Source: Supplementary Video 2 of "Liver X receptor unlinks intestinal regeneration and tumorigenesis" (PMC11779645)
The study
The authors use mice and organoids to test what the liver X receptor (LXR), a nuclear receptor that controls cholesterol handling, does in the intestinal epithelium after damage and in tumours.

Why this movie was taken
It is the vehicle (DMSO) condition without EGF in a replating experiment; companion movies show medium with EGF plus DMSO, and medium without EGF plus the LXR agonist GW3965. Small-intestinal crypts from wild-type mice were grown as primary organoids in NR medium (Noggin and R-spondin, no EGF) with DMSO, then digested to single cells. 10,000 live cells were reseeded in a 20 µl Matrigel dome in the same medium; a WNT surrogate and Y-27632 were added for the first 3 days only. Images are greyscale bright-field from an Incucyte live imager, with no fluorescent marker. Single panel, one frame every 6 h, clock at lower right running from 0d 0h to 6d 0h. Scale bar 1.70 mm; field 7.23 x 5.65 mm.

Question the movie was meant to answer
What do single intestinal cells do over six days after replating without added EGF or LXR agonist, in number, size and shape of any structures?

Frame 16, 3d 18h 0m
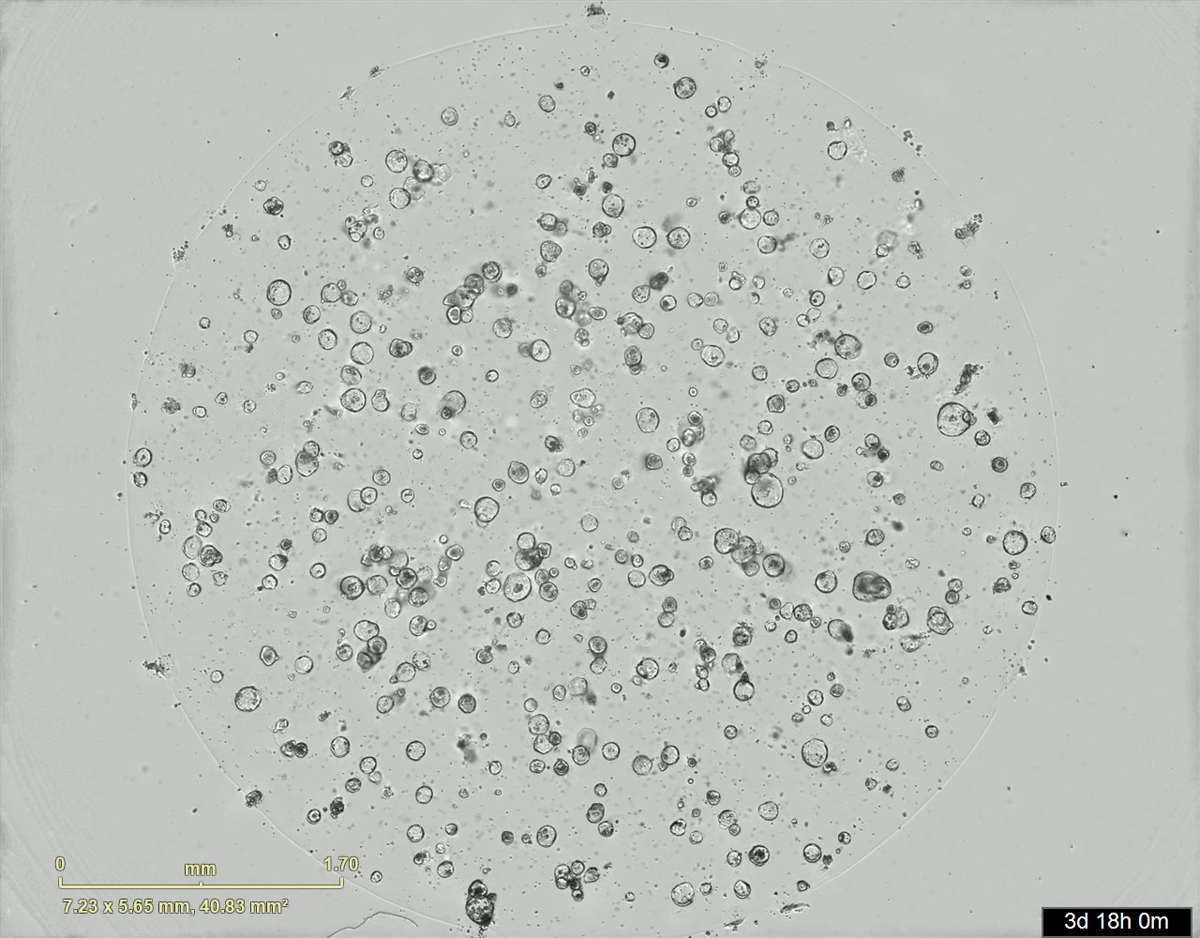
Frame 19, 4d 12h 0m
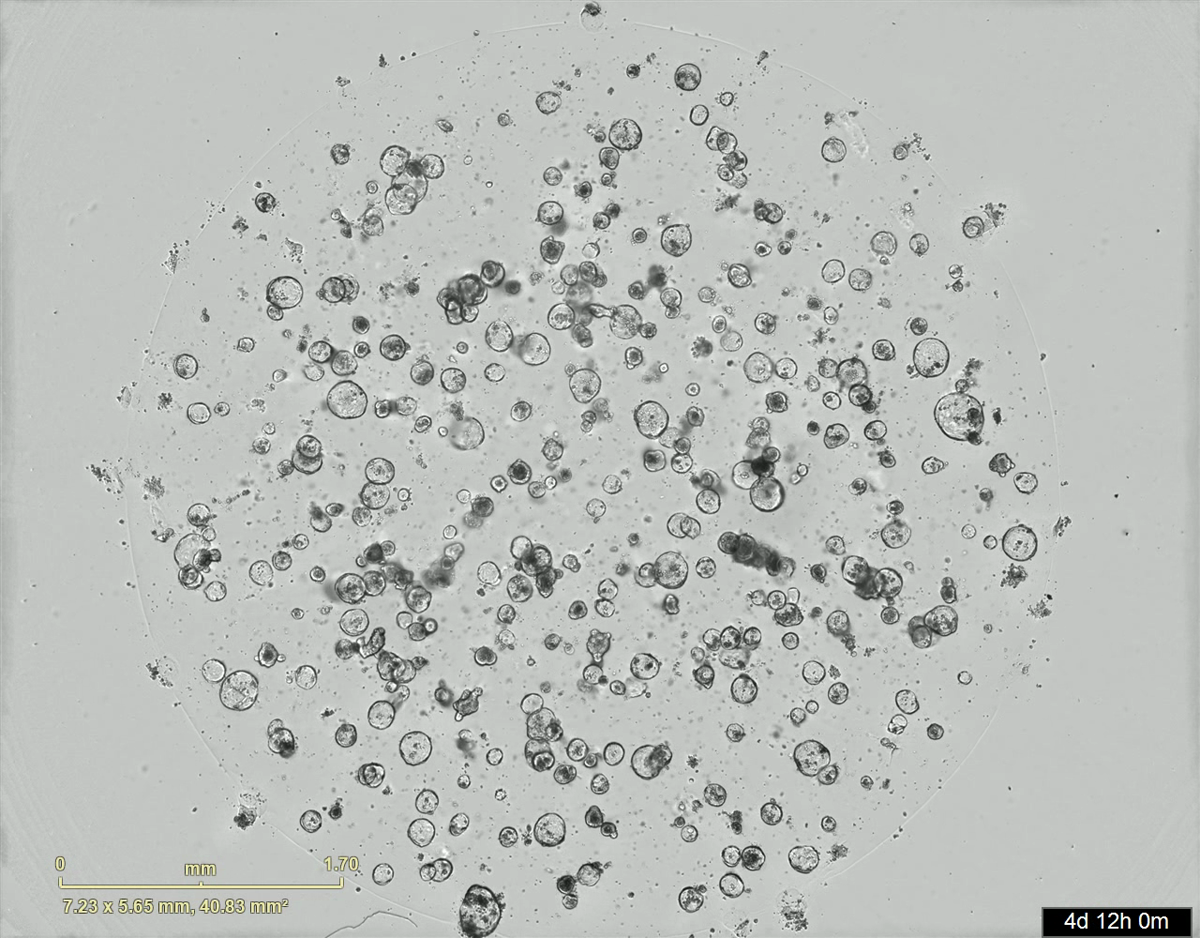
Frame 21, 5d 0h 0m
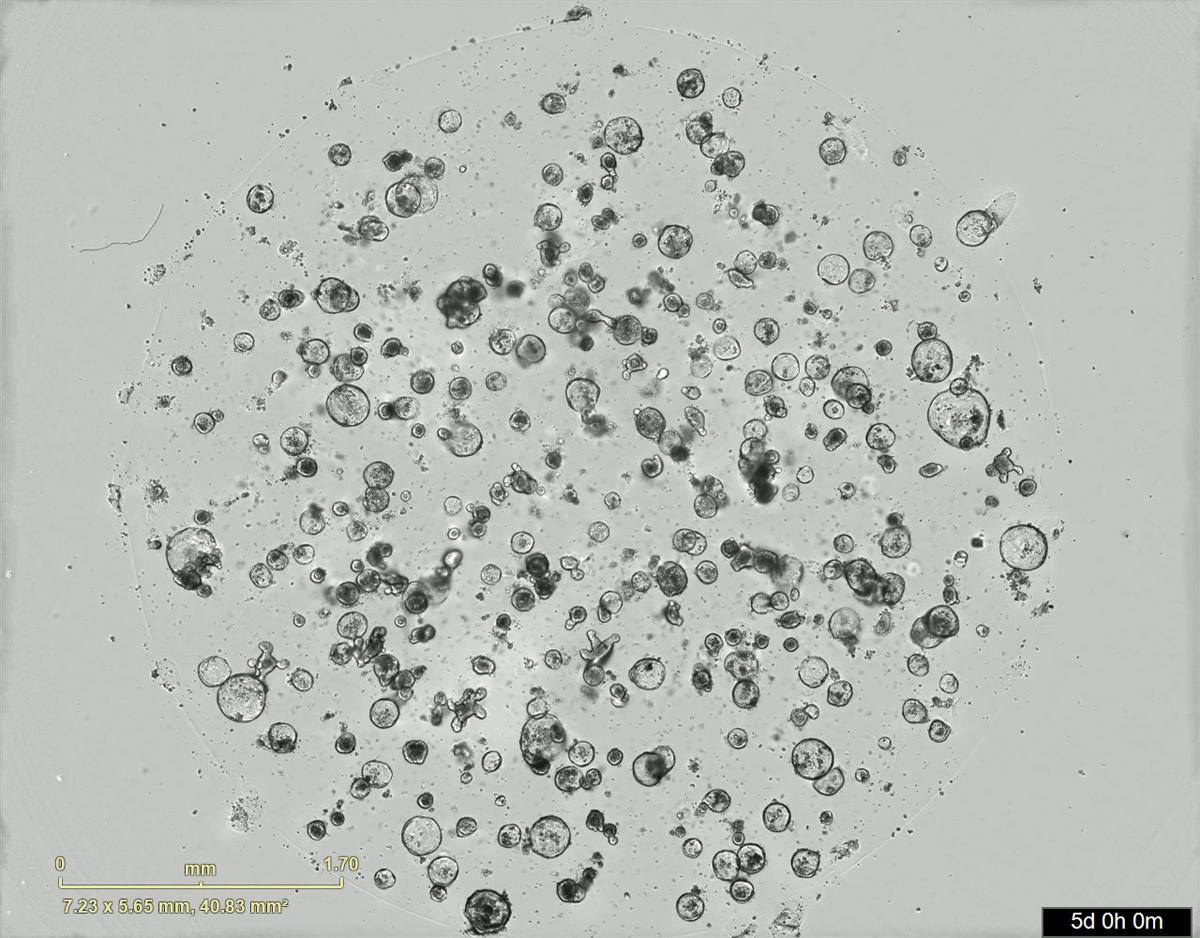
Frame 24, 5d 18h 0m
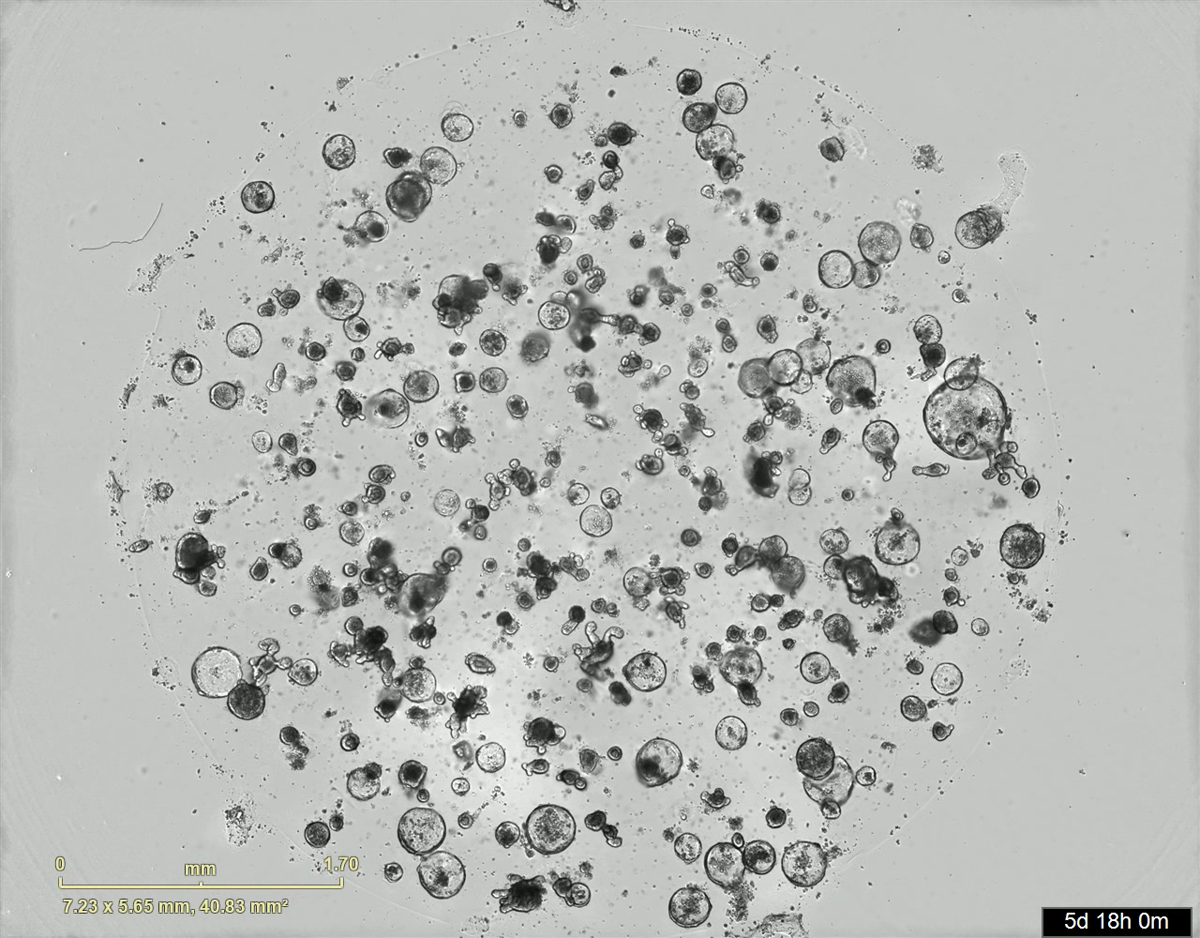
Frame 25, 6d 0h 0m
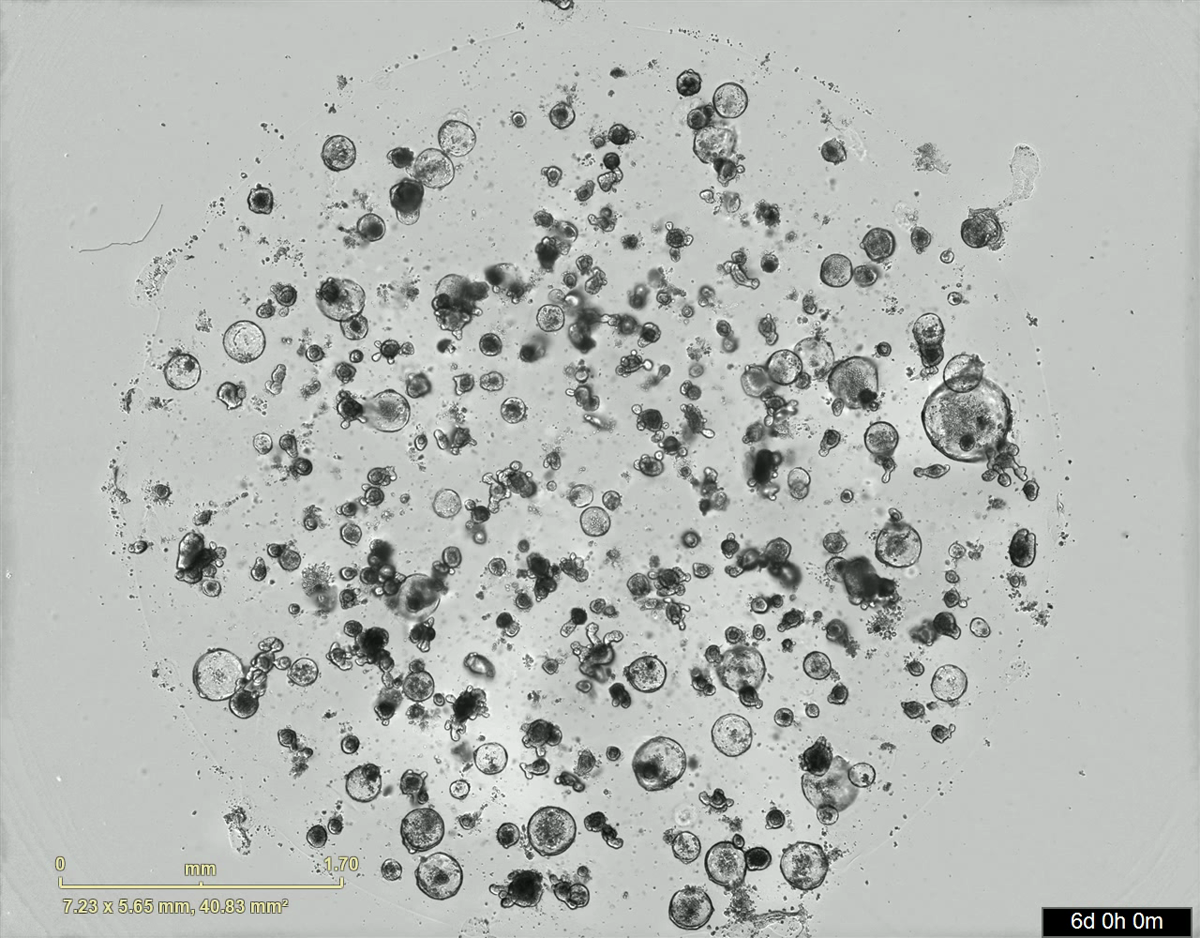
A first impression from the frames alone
Distant cysts darken and collapse on the same timetable, just after a possible second medium change. Seen: both cysts are largely clear or only spotted at 5d 0h, granular throughout at 5d 6h, compact and dark at 5d 12h, and knobby or budded by 5d 18h. A thin fibre outside the dome is absent at 4d 18h, present at 5d 0h and stays, so the plate may have been opened or refed in that interval. Inference: independent maturation clocks would not readily match to within 6 h in cysts that do not touch. A shared trigger, such as fresh R-spondin and Noggin, washed-out epithelial ligands, cooling or an osmotic change, could set off lumen loss and so help time budding. Intrinsic age since plating is the main alternative, because all founders started together and only some cysts respond.

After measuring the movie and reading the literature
Cyst collapse near feeding is mostly ordinary maturation
Two distant gut cysts did darken and shrink together soon after a likely day-5 feeding, but other cysts did so before and after, and tracked cysts showed no special jump at feeding in any of three small-intestine wells, so the match is probably chance within ordinary maturation.

Two of two named cysts do what the first reader described. They lie 2.3 mm apart, are fairly clear at 5d 0h, granular at 5d 6h, compact and dark at 5d 12h and knobby by 5d 18h, with radii roughly halved. The fibre also appears between 4d 18h and 5d 0h, and debris outside the dome is rearranged in all three small-intestine wells in that interval. Methods prescribe medium changes every two days after day 3, so a day-5 change is well supported, although no log gives the hour.

The shared trigger is not supported by the test that matters most. In cysts followed through five frames, darkening at 5d 0h does not exceed the flanking intervals in this dome (67 cysts, p 0.45), with EGF (86, p 0.76) or with GW3965 (74, p 0.15), and radius shows no excess either. Instead darkening starts around then and persists. The test drops cysts that deform too much to link, and would miss a lasting change begun by feeding.

The synchrony is also weak. Some cysts collapse before 5d 0h and others only by 5d 18h. Among 75-113 darkening events, distant pairs share an interval 14-16% of the time, little above the 11% expected for equal intervals. The pair was picked because it matched.

Evidence remains on the other side. Counting every clear cyst, 32 of 97 darken strongly in the handling interval here, against 15 of 93 before and 16 of 82 after. The excess in the pooled wells vanishes once each frame's brightness shift is removed (OR 1.13, p 0.45), but persists in this dome (OR 1.98, p 0.018). The same model flags an interval without handling. Both colon movies show a small same-cyst excess at 116 h, but an unhandled colon frame gives as much. The named cysts themselves darken after the 5d 0h peak.

The best account is ordinary maturation: cysts fill, lose lumen and bud over more than a day. A published study already links lumen loss to the onset of budding in single-cell-seeded organoids (PMC11999871); two other close papers could not be opened. The reviewer figure shows mean ENR organoid area peaking near 4.75 days and then falling, while both NR curves rise slowly; it does not discuss feeding. Whether feeding contributes is untested and would need shifted feeding and mock opening.

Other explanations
1. Medium change provokes lumen loss in ripe cysts (about 15%). FOR: 32/97 in this dome; mean radius ratio falls 1.027 to 0.971 here and 1.013 to 0.944 in ENR. AGAINST: same-cyst test null in 3 of 3 small-intestine wells (it keeps only cysts linked in five frames, so it may lose the strongest collapses). NR+GW radius hardly changes (0.981 to 0.974). Pooled OR is 1.13 (p 0.45) after removing each frame's brightness shift, though this dome keeps 1.98 (p 0.018). The age model also flags the last frame, with no handling (OR 7, p 0.001), so p values are too generous. The named cysts darken after the 5d0h count peak. At the first change (3d0h) there is no excess here (28/168 after 21/118), but one in ENR (65/328 after 22/219) and NR+GW (36/148 after 8/69), where optics and growth are not separated.
2. Jolting stirs luminal debris. Interior texture rises at handling in NR+GW (+3.2) and colon GW (+3.1), but not here (+0.2) or in ENR (-0.7). No reversal of brightness follows in any well. It cannot explain budding.
3. Optics. Fixed-debris contrast at 5d0h is ordinary here (0.84) but high in ENR (0.98); rim 111 to 108 and halo 197 to 197 here. A small contribution is possible.
4. Washing out EGFR ligands: darkening also occurs with EGF; not directly tested.

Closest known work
PMC11999871 (Nat Phys 2025; opened): nearest paper read. Mouse small-intestinal organoids from single cells; lumen volume reduction at the onset of morphogenesis is required for budding, and early lumen inflation impairs it. Same: a cyst loses lumen and then buds. Differs: earlier stage (days 3-4), drug inflation and modelling, no feeding-time question in the passages read. Left as new: only an unproved link with feeding.
PMC11779645 (source; opened): feeding schedule and area curves, no per-cyst timing.
PMC8419000 (Inflation-collapse dynamics drive patterning and morphogenesis in intestinal organoids, Cell Stem Cell 2021, cited) and PMC7611697 (Nat Cell Biol 2021, cited): could not be opened, so they may already cover this.
PMC7903752 and PMC9079111: abstracts only; organoid tracking in other tissue, and extruded dead cells in the lumen.

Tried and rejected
Feeding as a pulse: same-cyst excess null in 3 of 3 small-intestine wells; small in both colon wells, with an equal signal at an unhandled colon frame. In this dome the frame before handling gives a significant effect of the opposite sign (+4.8, p 0.006), since darkening then accelerates. Synchrony of distant pairs: close to chance. Whole-field dark fraction: no step at 5d0h (0.0453, 0.0547, 0.0631). Stricter event definitions keep the excess here but give no clear peak in NR+GW (6/119 then 7/103 with final grey below 125). An earlier run of the same-cyst test gave no output and was replaced by a check.

